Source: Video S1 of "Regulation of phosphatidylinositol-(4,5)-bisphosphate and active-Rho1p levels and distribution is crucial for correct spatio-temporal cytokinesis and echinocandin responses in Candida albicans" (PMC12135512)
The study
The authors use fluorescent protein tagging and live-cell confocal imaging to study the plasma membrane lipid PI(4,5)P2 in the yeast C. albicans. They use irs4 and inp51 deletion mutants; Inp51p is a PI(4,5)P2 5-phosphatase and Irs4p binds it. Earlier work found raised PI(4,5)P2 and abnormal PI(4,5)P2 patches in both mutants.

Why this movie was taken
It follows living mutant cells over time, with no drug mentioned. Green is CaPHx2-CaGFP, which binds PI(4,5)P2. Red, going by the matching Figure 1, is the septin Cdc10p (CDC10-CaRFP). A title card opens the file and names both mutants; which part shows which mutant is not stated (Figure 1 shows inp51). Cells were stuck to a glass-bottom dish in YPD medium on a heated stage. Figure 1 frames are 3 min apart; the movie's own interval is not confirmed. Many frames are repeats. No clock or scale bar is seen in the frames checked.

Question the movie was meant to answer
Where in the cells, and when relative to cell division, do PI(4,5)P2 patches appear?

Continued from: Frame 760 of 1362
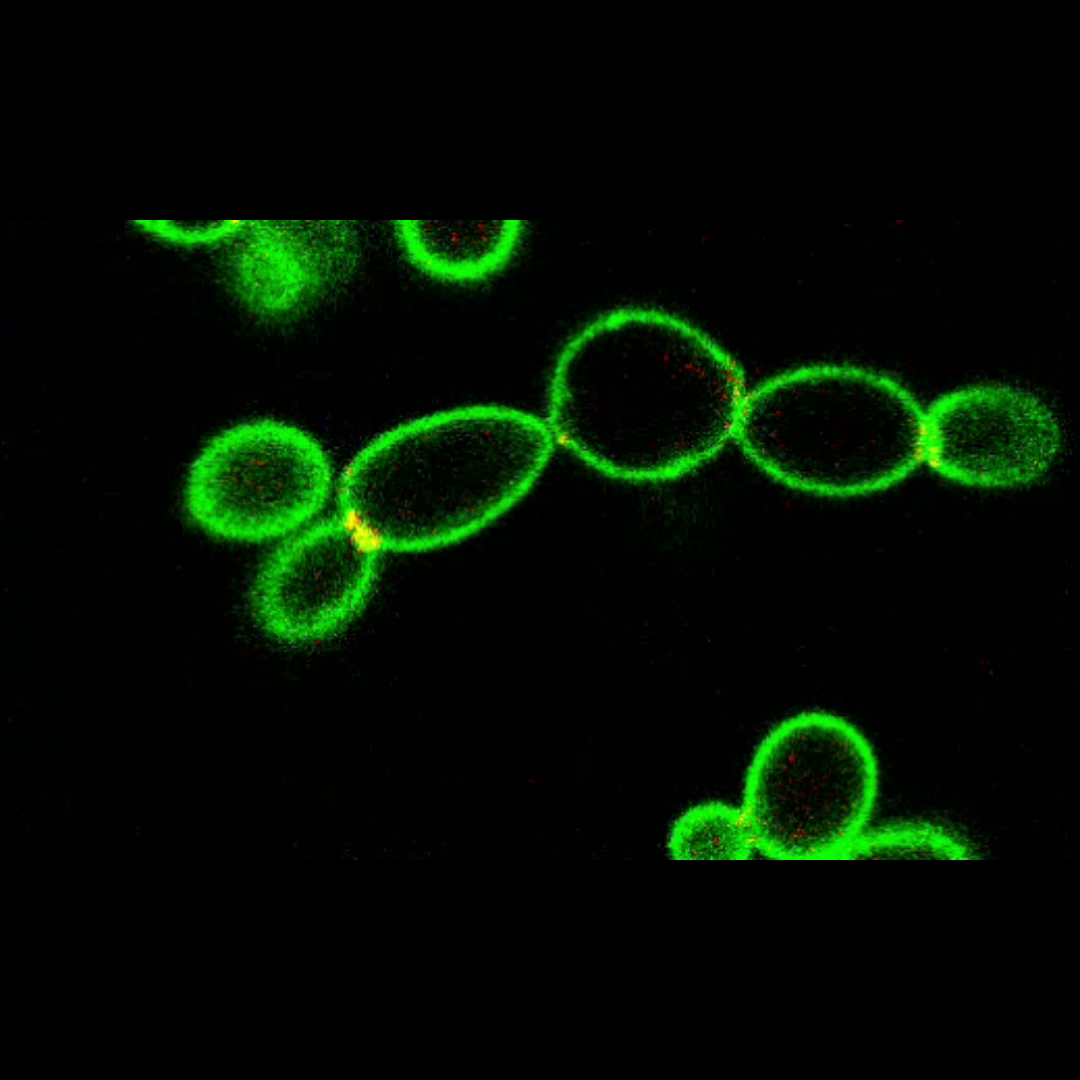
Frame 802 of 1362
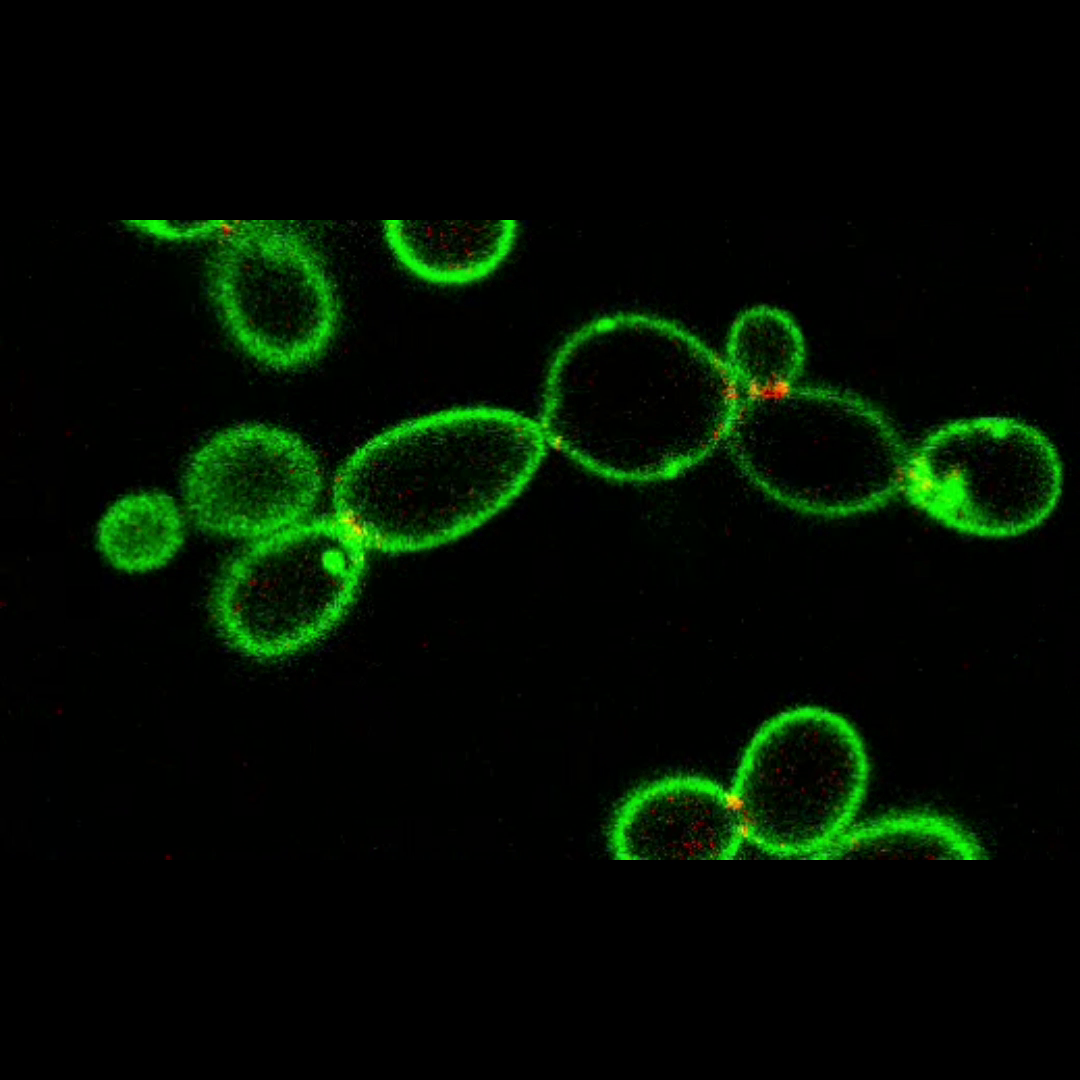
PI(4,5)P2 patches now appear on the daughter side of two necks, late in division. In the oval mother's bud, a CaPHx2-CaGFP focus arises just inside the neck one recorded step after two separate Cdc10p rings were clear. It lengthens into a rod and becomes an irregular mass, while Cdc10p still lies on both sides of the junction but weaker and broken up. Within a step or two of the focus, the mother gathers Cdc10p at its opposite pole and rebuds. The order is therefore septin splitting, then patch, then a new cycle.

The elongated cell's bud follows a similar path, though less fully resolved. Its growth slows almost to a stop and its collar weakens, then a round patch appears beside the neck in the last step. Cdc10p there spreads along the mother's rim without forming two clean rings. The isolated cell's bud and a new bud on the end cell grow without a patch.

The patches reach into the cell, so they probably include infolded membrane; in budding yeast, losing related 5-phosphatases together causes such invaginations. Local failure to clear PI(4,5)P2 after membrane delivery could seed them, but this is untested.

The round cell's thickening persists and a second joins it, and the first daughter gains a small focus on its side wall, so not every accumulation lies at a neck.

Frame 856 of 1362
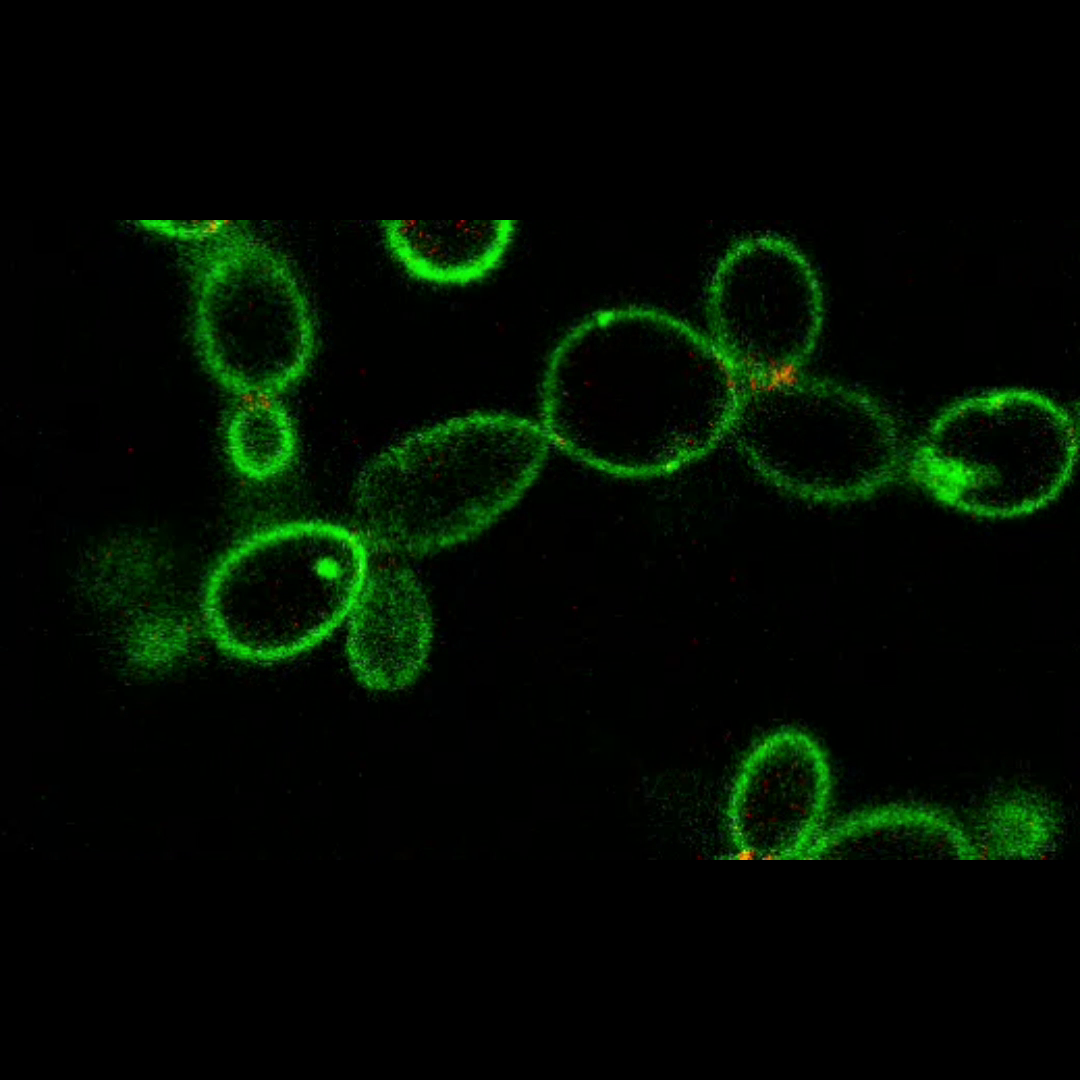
The two daughter-side PI(4,5)P2 patches outlast the divisions that preceded them. The elongated mother has rebudded beside its previous neck, strengthening the case that its last cycle had finished, and that bud grows throughout. Its first daughter's patch meanwhile condenses into a rounder body that looks detached from the rim, although a thin membrane link could lie outside this plane. The oval mother's daughter keeps its irregular neck-side mass, now somewhat more compact, while the mother's next bud becomes a large ovoid behind a strong Cdc10p collar.

This persistence suggests slow clearance of lipid or trapped membrane, probably reflecting impaired phosphatase activity, though no wild-type cell is shown for comparison. The daughter's side-wall focus and the round cell's two thickenings also last.

A neighbouring cell above the end cell buds too, Cdc10p marking the neck and CaPHx2-CaGFP an even rim, so growing buds still show no patch. The isolated mother-bud pair drifts out of view, leaving its cytokinesis untested.

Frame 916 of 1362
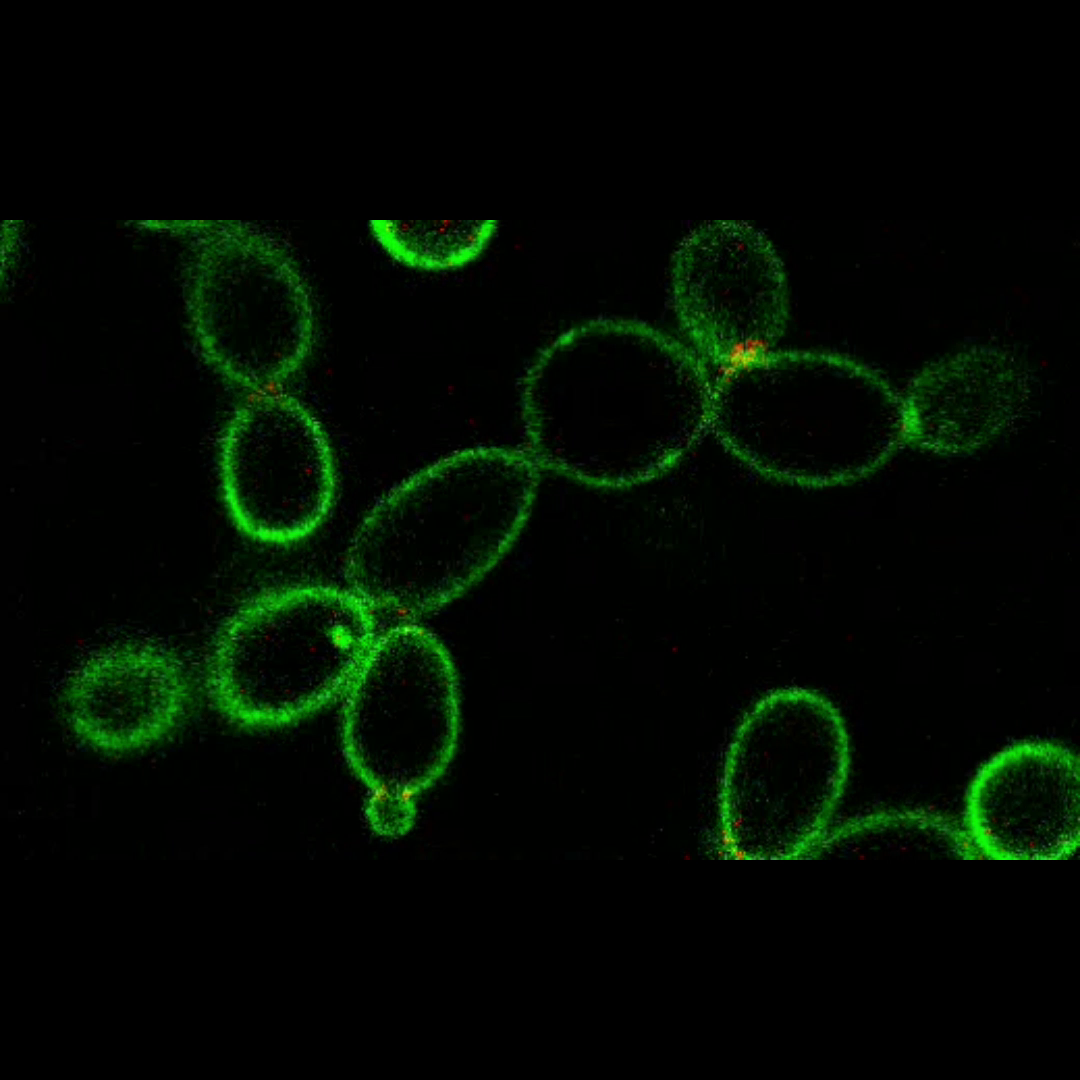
The patch-bearing daughter is still cycling, so its PI(4,5)P2 accumulation does not block budding. The elongated mother's first daughter gathers Cdc10p at the pole opposite its patch and carries a bud there, first seen as an out-of-focus haze and then as a sharp rim almost as large as its own. Its patch fades, vanishes and then returns as its sister moves out of and back into focus, so this is a shifted optical section, not clearance. On return it touches the neck-side rim, which weakens the earlier detached reading and fits an infolding still joined to the membrane.

The mother's second daughter now has its own small bud, with Cdc10p on both sides of the neck. It has probably divided already, yet shows no patch at its birth neck in this plane. Its division fell partly out of focus, so a brief or off-plane patch remains possible.

The neighbouring cell's bud expands quickly, then slows as its Cdc10p weakens, again without a patch. At the oval mother's next neck, Cdc10p fades several-fold and then returns as a broad band. The recovery points to the same focus shift rather than collar disassembly. Two separate rings, like those at this mother's previous neck, do not appear, so this cytokinesis has not visibly begun.

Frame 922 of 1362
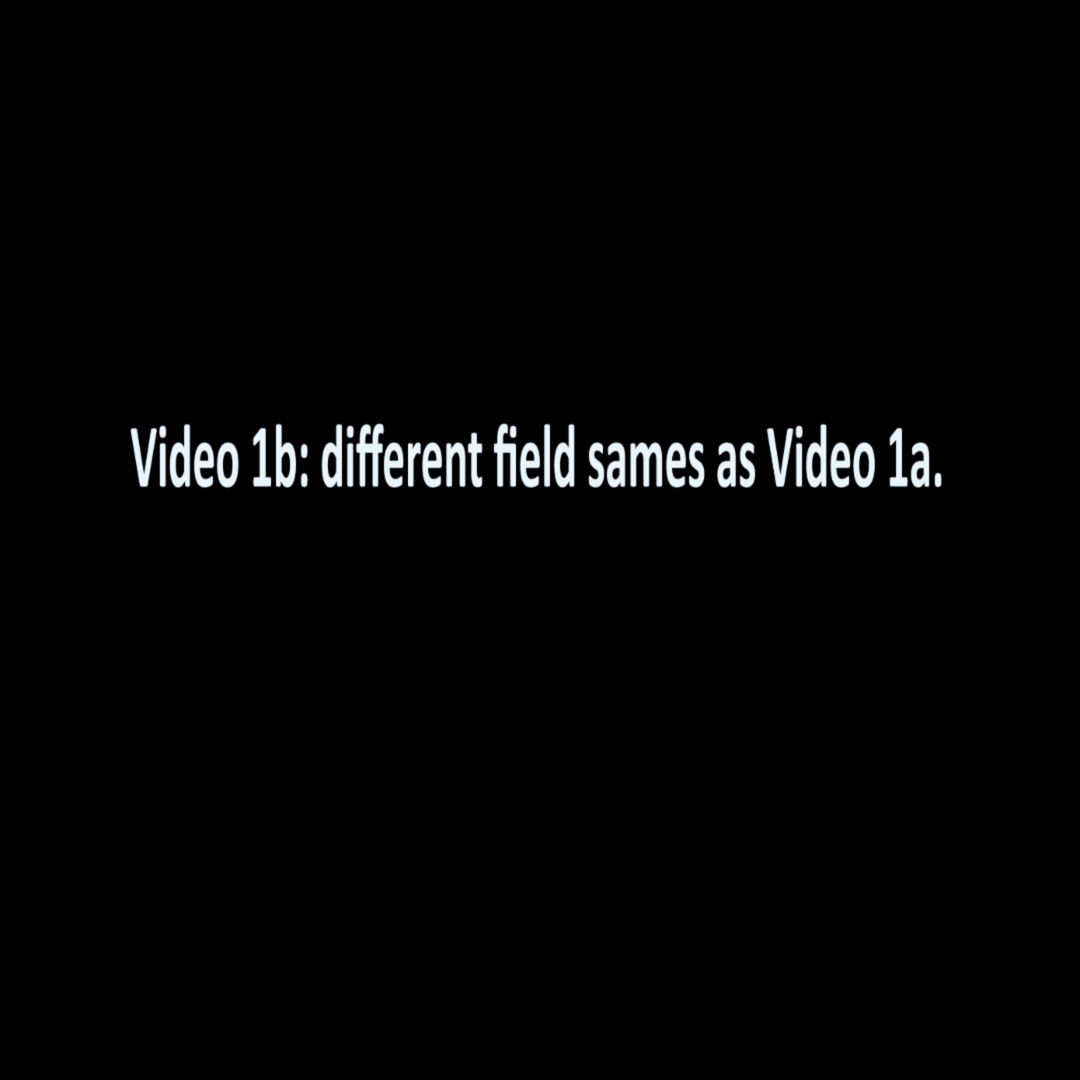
The first family of mutant cells leaves view here, replaced by a card announcing part 1b as a different field, so no cell biology happens in this interval. The recording ends before the oval mother's second collar visibly splits, so a repeat of its first, well-timed division is lost.

Part 1a shows two patches arising inside daughters beside the neck, late in division, and lasting into the next cycle. One is well ordered: bud growth stops, the Cdc10p collar splits into two rings, the patch appears, and the mother rebuds. The other follows slowed growth and a weakening collar, without resolved rings. Part 1a also leaves side-wall foci and a probable division with no visible patch, so the link to cytokinesis is good in one case but not strict.

The card says the new field is the same as 1a, which probably means the same strain and conditions, though it names neither mutant. If so, 1b would be a repeat in unrelated cells rather than a comparison of *irs4* with *inp51*. Its cells need a fresh baseline: any CaPHx2-CaGFP patch already present at the start cannot be timed against septin splitting.

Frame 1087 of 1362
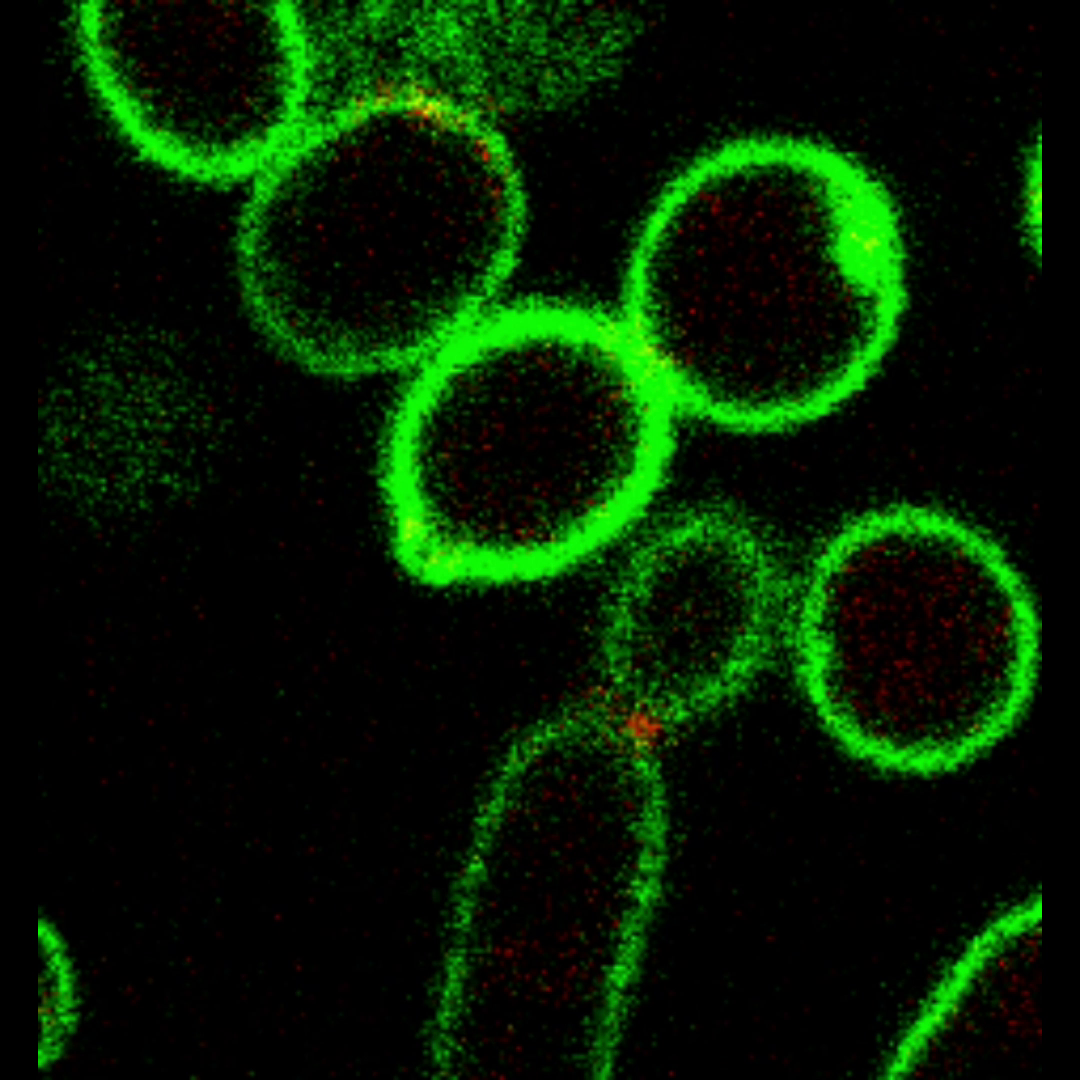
The second group of mutant cells is now visible at mixed cycle stages, and one already carries a PI(4,5)P2 patch. In that round cell, CaPHx2-CaGFP forms a broad mass bulging inward from the rim, on the side away from its junction with the bright-rimmed neighbour. Faint Cdc10p signal at that junction suggests a possible mother-daughter pair. If so, this patch is not at their shared neck, but it could mark an older division site or an unrelated one, and its birth was not seen.

The elongated cell is the better baseline: it carries a small bud with Cdc10p at the neck, strongest on one side, and no patch, though both rims are dim and perhaps off-focus. The bright-rimmed cell tapers to a corner opposite the junction, with a trace of Cdc10p there, possibly a bud site or old scar. Its stronger rim could reflect more PI(4,5)P2, more probe or better focus. Another cell's Cdc10p borders a hazy neighbour, perhaps an out-of-plane neck.

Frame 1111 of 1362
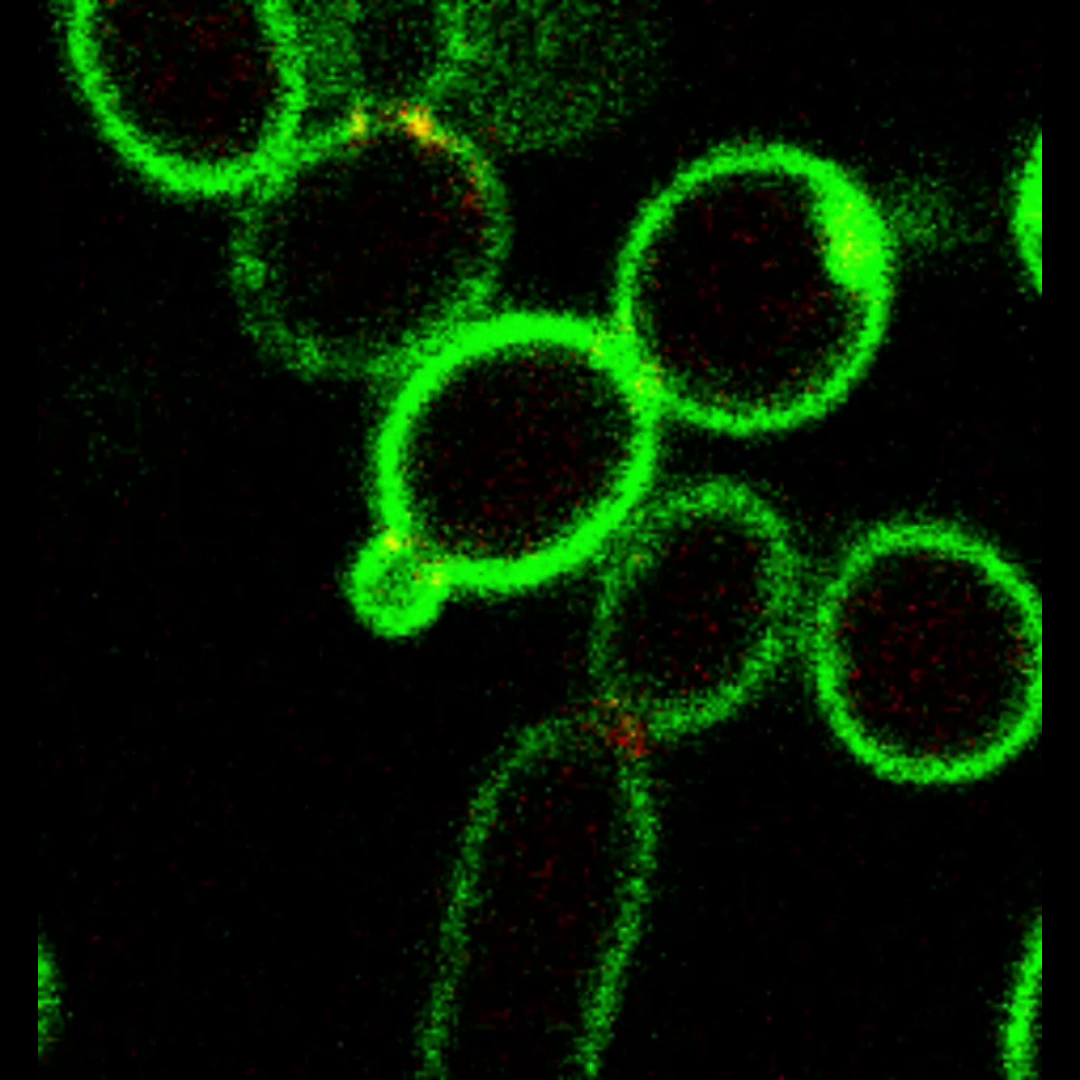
Two cells are starting buds, and one does so at its existing PI(4,5)P2 patch. In the round cell, Cdc10p begins to gather at the patch. The signal there starts no higher than along the bright-rimmed cell's membrane and rises by about two-thirds, while that membrane's stays constant, so probe bleed-through cannot explain the rise. At the same time a faint CaPHx2-CaGFP haze appears outside the membrane beside it, probably a bud emerging slightly out of focus. The patch itself persists almost unchanged, consistent with slow turnover.

The bright-rimmed cell buds exactly at its tapered corner, which was therefore an emerging bud site rather than an old scar. A nub pushes out and rounds into a small sphere, while weak Cdc10p flanks its base as expected for a young septin collar. CaPHx2-CaGFP at first fills the nub, then resolves into a rim around a dimmer interior, so the early solid signal probably came from closely packed membrane rather than a patch.

The elongated cell's bud also grows without a patch, its neck Cdc10p becoming a little more diffuse; no split rings are visible. The upper cell's Cdc10p sharpens into two spots beneath a neighbour whose rim is coming into view, supporting an out-of-plane neck.

